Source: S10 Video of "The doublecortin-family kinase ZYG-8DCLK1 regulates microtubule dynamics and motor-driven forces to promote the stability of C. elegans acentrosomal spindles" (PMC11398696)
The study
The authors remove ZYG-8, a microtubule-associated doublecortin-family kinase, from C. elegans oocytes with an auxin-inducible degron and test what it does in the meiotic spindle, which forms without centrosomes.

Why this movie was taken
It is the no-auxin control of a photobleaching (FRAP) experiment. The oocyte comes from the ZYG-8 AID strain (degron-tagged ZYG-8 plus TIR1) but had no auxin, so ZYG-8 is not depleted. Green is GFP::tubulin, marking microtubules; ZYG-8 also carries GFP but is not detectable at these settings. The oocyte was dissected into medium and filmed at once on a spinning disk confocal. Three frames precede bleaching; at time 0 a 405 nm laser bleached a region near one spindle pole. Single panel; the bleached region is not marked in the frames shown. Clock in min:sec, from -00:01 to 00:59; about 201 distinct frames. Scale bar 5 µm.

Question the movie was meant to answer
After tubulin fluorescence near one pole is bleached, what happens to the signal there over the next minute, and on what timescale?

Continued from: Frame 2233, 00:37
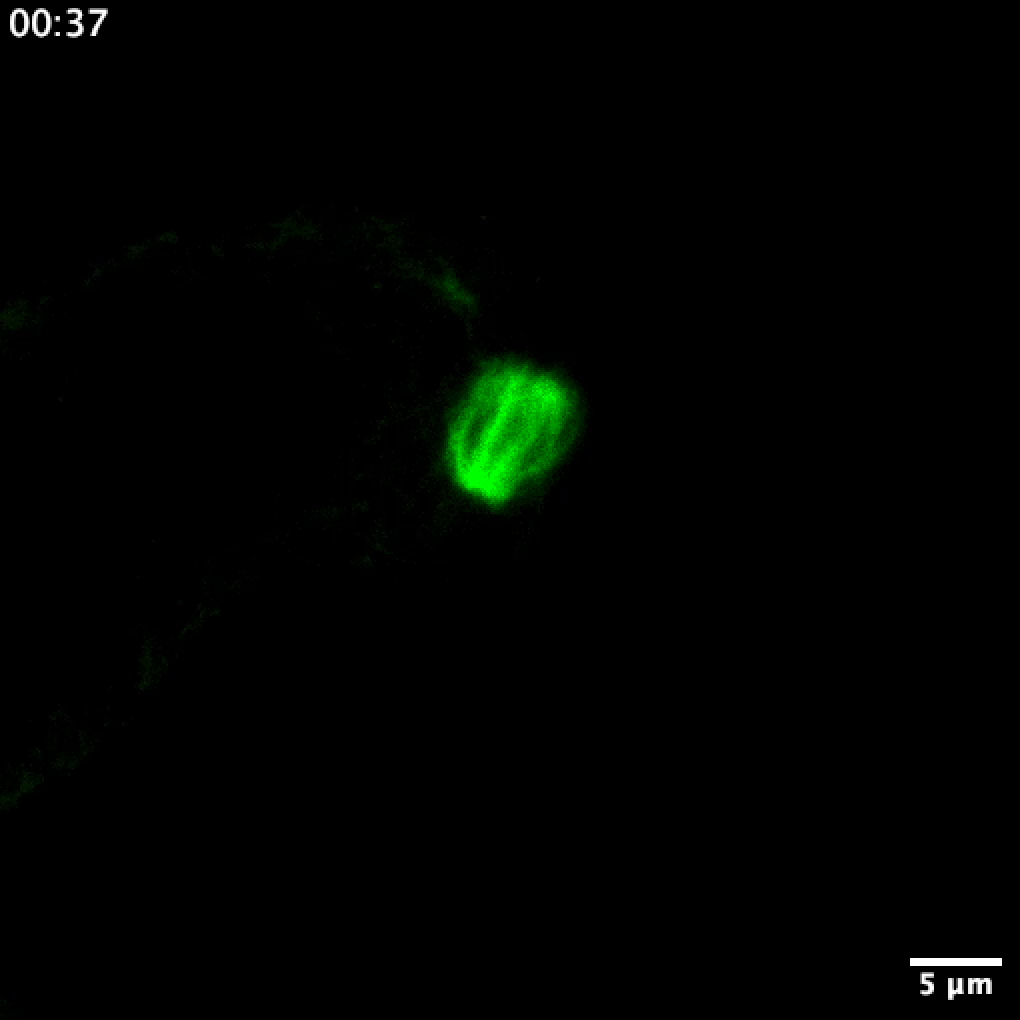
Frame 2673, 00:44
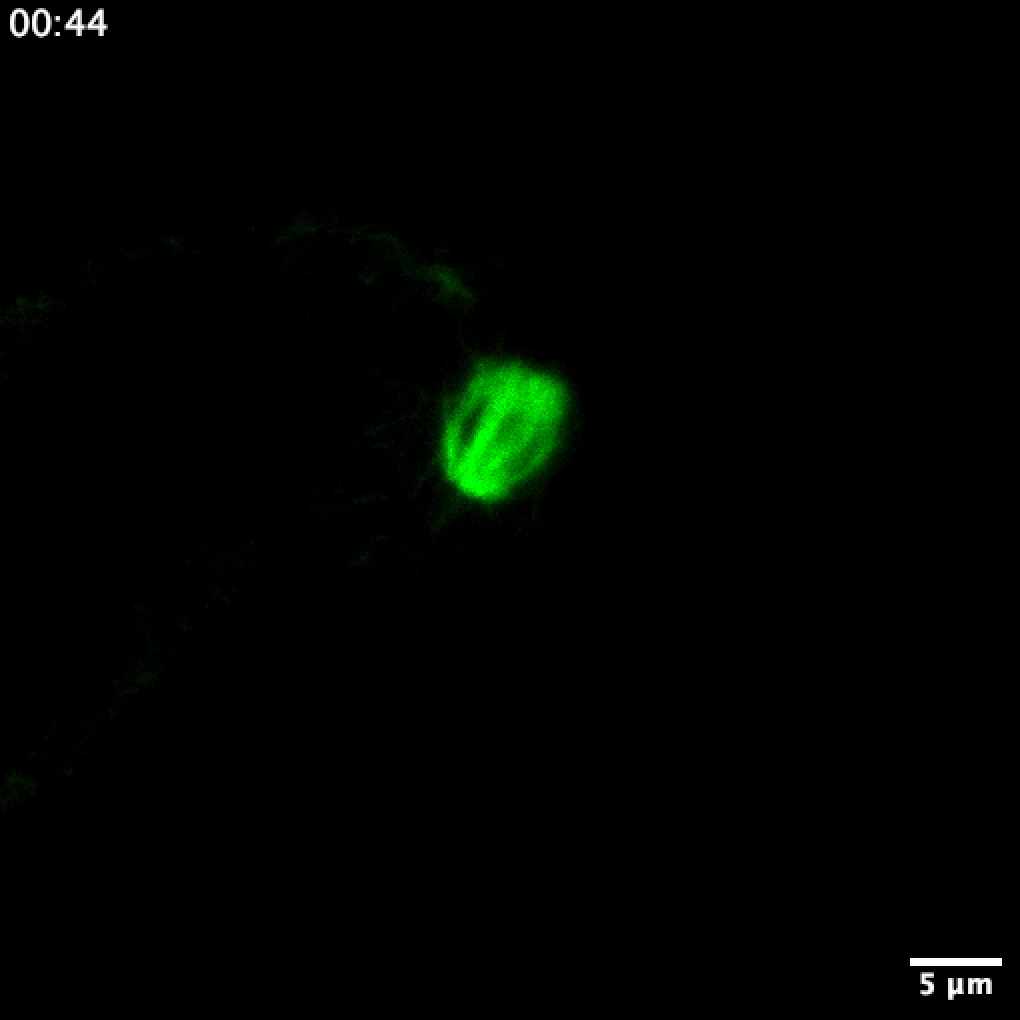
The spindle now carries GFP::tubulin across the whole breadth of its bleached end: signal that stood out mainly in an outer corner has become a wide band joined to the bundle ends. The unbleached pole hardly brightens over the same seconds, so this is probably late exchange spreading unbleached tubulin through the remaining pole microtubules. However, the gaps between bundles sharpen, so some of the apparent gain may come from a roll through focus. No bright mark travels from the unbleached pole, so growth from the soluble pool still fits best.

Faint fibres appear outside the spindle from about 00:39, splaying a micrometre or two from the unbleached pole; they are clearest near 00:42 and still present at 00:44. They may be microtubules growing past the broad pole into the cytoplasm, since no centrosome confines them, but no growing tip can be followed and the focus change could have revealed existing ones. Spindle length holds near 8 µm, and the roughly half-micrometre shift is again shared with the peripheral patch.

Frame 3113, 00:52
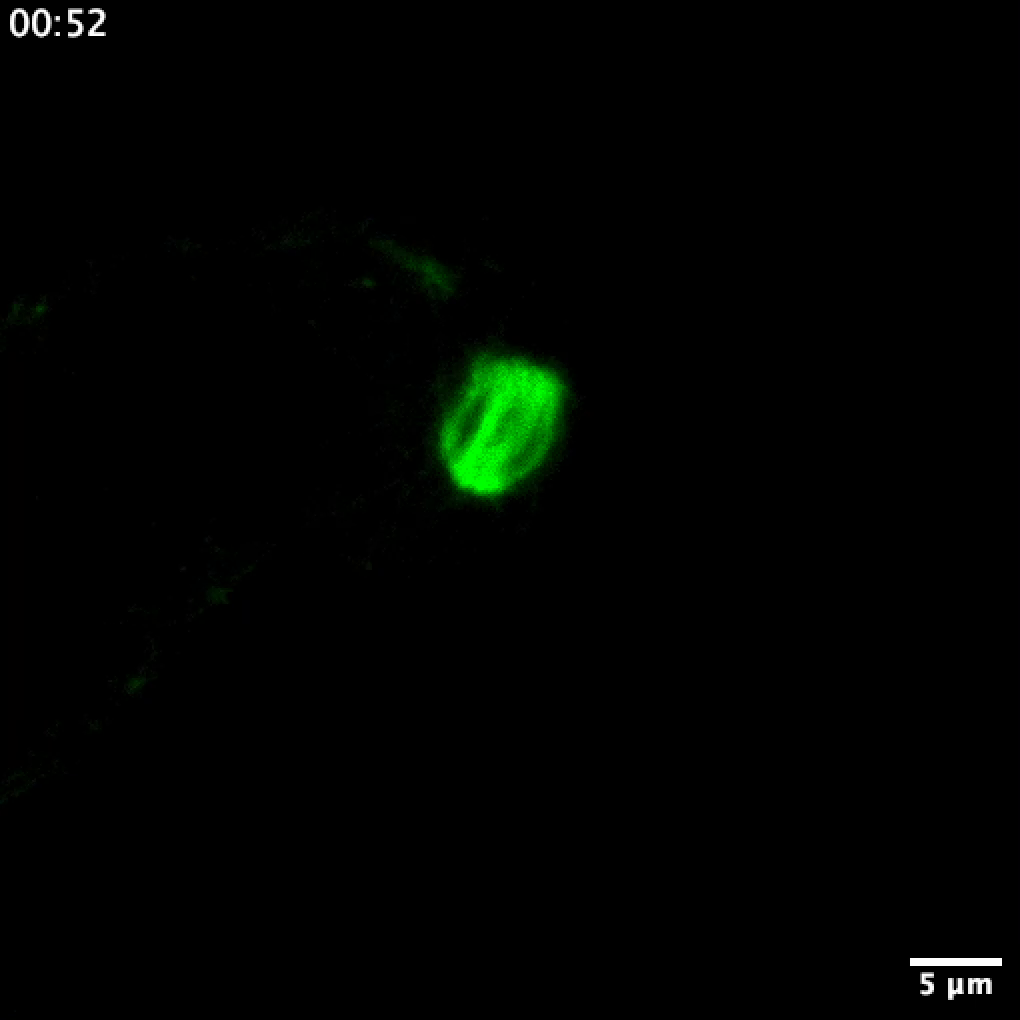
The spindle's tubulin exchange has nearly reached an apparent plateau: over these eight seconds the most strongly bleached part gains only a few per cent of GFP::tubulin and is back near its pre-bleach level, in a wide band joined to the same bundles. The side of that end nearer the oocyte interior brightens a little more, past its pre-bleach level, which simple refilling can't explain; bundles tilting into focus or gaining polymer could. Turnover probably continues unseen, as one unbleached subunit replaces another. Spindle length, the gaps beside the central bundle and the bright unbleached pole all persist, so this spindle has refilled its bleached side within a minute without reorganising.

The faint fibres beyond the unbleached pole fade gradually and are mostly gone by about 00:50, so any microtubules there were not lasting extensions of the spindle. Depolymerisation or a focus change could explain their loss. The peripheral patch shortens and brightens as its spindle-facing end retreats by about 1 µm, whereas the spindle shifts only about 0.3 µm. The shared drift inferred earlier therefore doesn't account for all the movement here; the patch may be remodelling or tilting.

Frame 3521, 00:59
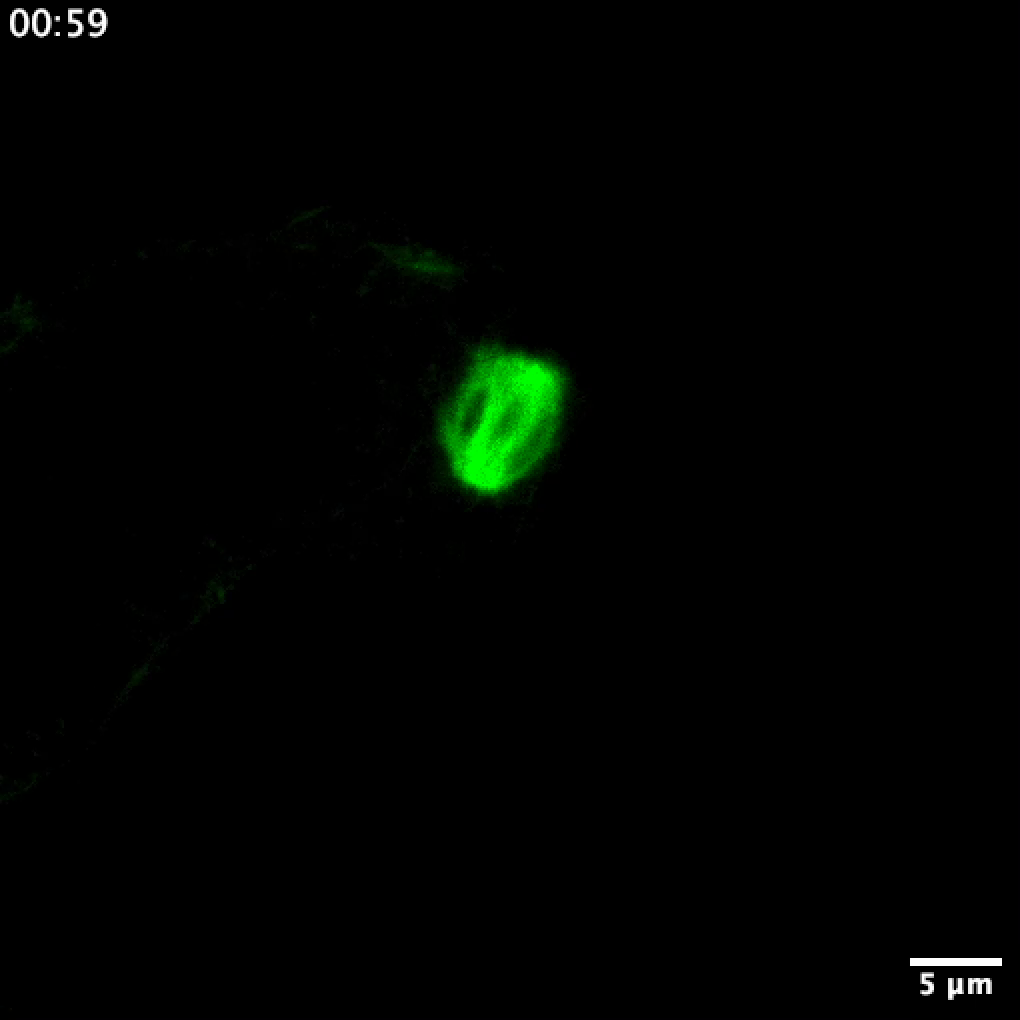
The spindle ends the minute still bipolar and near 8 µm long, with its bleached end holding its recovered GFP::tubulin at or slightly above the pre-bleach level. The signal there is less even than at 00:52. It concentrates again at the outer corner and along a bundle running toward the unbleached pole, while the gap beside the central bundle opens gradually from about 00:55. Bundles may be shifting sideways or tubulin redistributing between them, but a slight roll through focus would look the same. The bright corner sits where it stood out at 00:29, so it isn't a mark arriving from the other pole.

Overall, about a quarter of the lost signal was back by 00:06, about half by 15 to 19 s after the pulse and nearly all by about 45 s. That is close to the 14.6 s half-time reported for tubulin at other C. elegans oocyte spindle poles (PMC9757581), and it shows no need for a large stable fraction with ZYG-8 present. The whole spindle finishes somewhat brighter than before the bleach, so the last part of the rise is not exchange alone. ZYG-8's contribution needs the depleted oocytes.

The peripheral patch swings to a flatter angle and thins while the spindle barely moves, so it is probably remodelling or tilting locally rather than simply drifting.

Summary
The oocyte holds a bipolar meiotic spindle about 8 µm long while replacing the tubulin in it. Without centrosomes, such spindles are known to depend on motors and crosslinkers that sort microtubules into bundles and gather their ends into poles. Here the bundles ran between two broad ends before the bleach and still did at 00:59.

Just before the clock reached 0, GFP::tubulin fell by about 60 to 70% around one pole while the spindle outline persisted, so the laser most likely switched off GFP without removing the microtubules. The bleached end then refilled steadily: about a quarter of the loss was back by 00:06, half by 15 to 19 s, and nearly all by about 45 s. Nothing bright crossed from the unbleached pole, so the new signal probably came mainly from microtubules shrinking and regrowing from unbleached soluble tubulin. In the first 15 s or so the midspindle side of the bleached end led, and the bright signal of the other half drew in toward its own pole, which suggests poleward movement as well. ZYG-8 was present, so this is the reference behaviour. The spindle also drifted about 4 µm, with gaps between bundles changing shape, probably partly through focus.

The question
The bleached end recovers its GFP::tubulin within the minute, without loss of spindle structure. The third frame labelled -00:01 shows the loss, 00:06 about a quarter of the return, 00:14 about half, 00:22 about 60 to 75%, and 00:44 and 00:59 the refilled end.

In a region that follows the spindle, half of the lost signal returns in about 15 to 19 s, or 12 to 16 s if scaled to the unbleached half. That agrees with 14.6 s for tubulin at other oocyte poles (PMC9757581); a narrow stripe recovered in about 4 s (PMC8225387), perhaps because it is a smaller mark that refills and moves faster. Completeness is less certain: the whole spindle ends about 9% brighter than before the bleach, so focus or added polymer lifts the late signal. One control oocyte also cannot show what ZYG-8 contributes.

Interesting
Tubulin may move poleward in both halves while it turns over, since the midspindle side refills first and the opposite bright zone shrinks toward its pole. Poleward motion of about 8.5 µm/min is known in these spindles (PMC8225387), but confidence here is moderate, because faster turnover near the midspindle or a roll through focus could look similar. A narrow bleached stripe in each half, tracked against a chromosome marker, would test this. The recovery itself is described about as well by one exchanging population as by two.

Faint fibres come and go around the spindle: a tuft on its oocyte-interior side is present before the bleach and thins out, and from about 00:39 some splay beyond the unbleached pole before fading by about 00:50. They could be short-lived microtubules escaping a pole that no centrosome confines. I am moderately sure they are microtubules, but unsure that they grow from the pole. Tracking a plus-end marker such as EBP-2 in fast volumes would show their origin.

The spindle drifts about 4 µm, while a nearby peripheral patch grows, brightens, elongates and changes angle. Cytoplasmic flow, cortical remodelling or settling after dissection could explain this. The movement is clear, its cause is not. Tracking yolk granules and a membrane marker, in dissected and intact worms, would separate these.

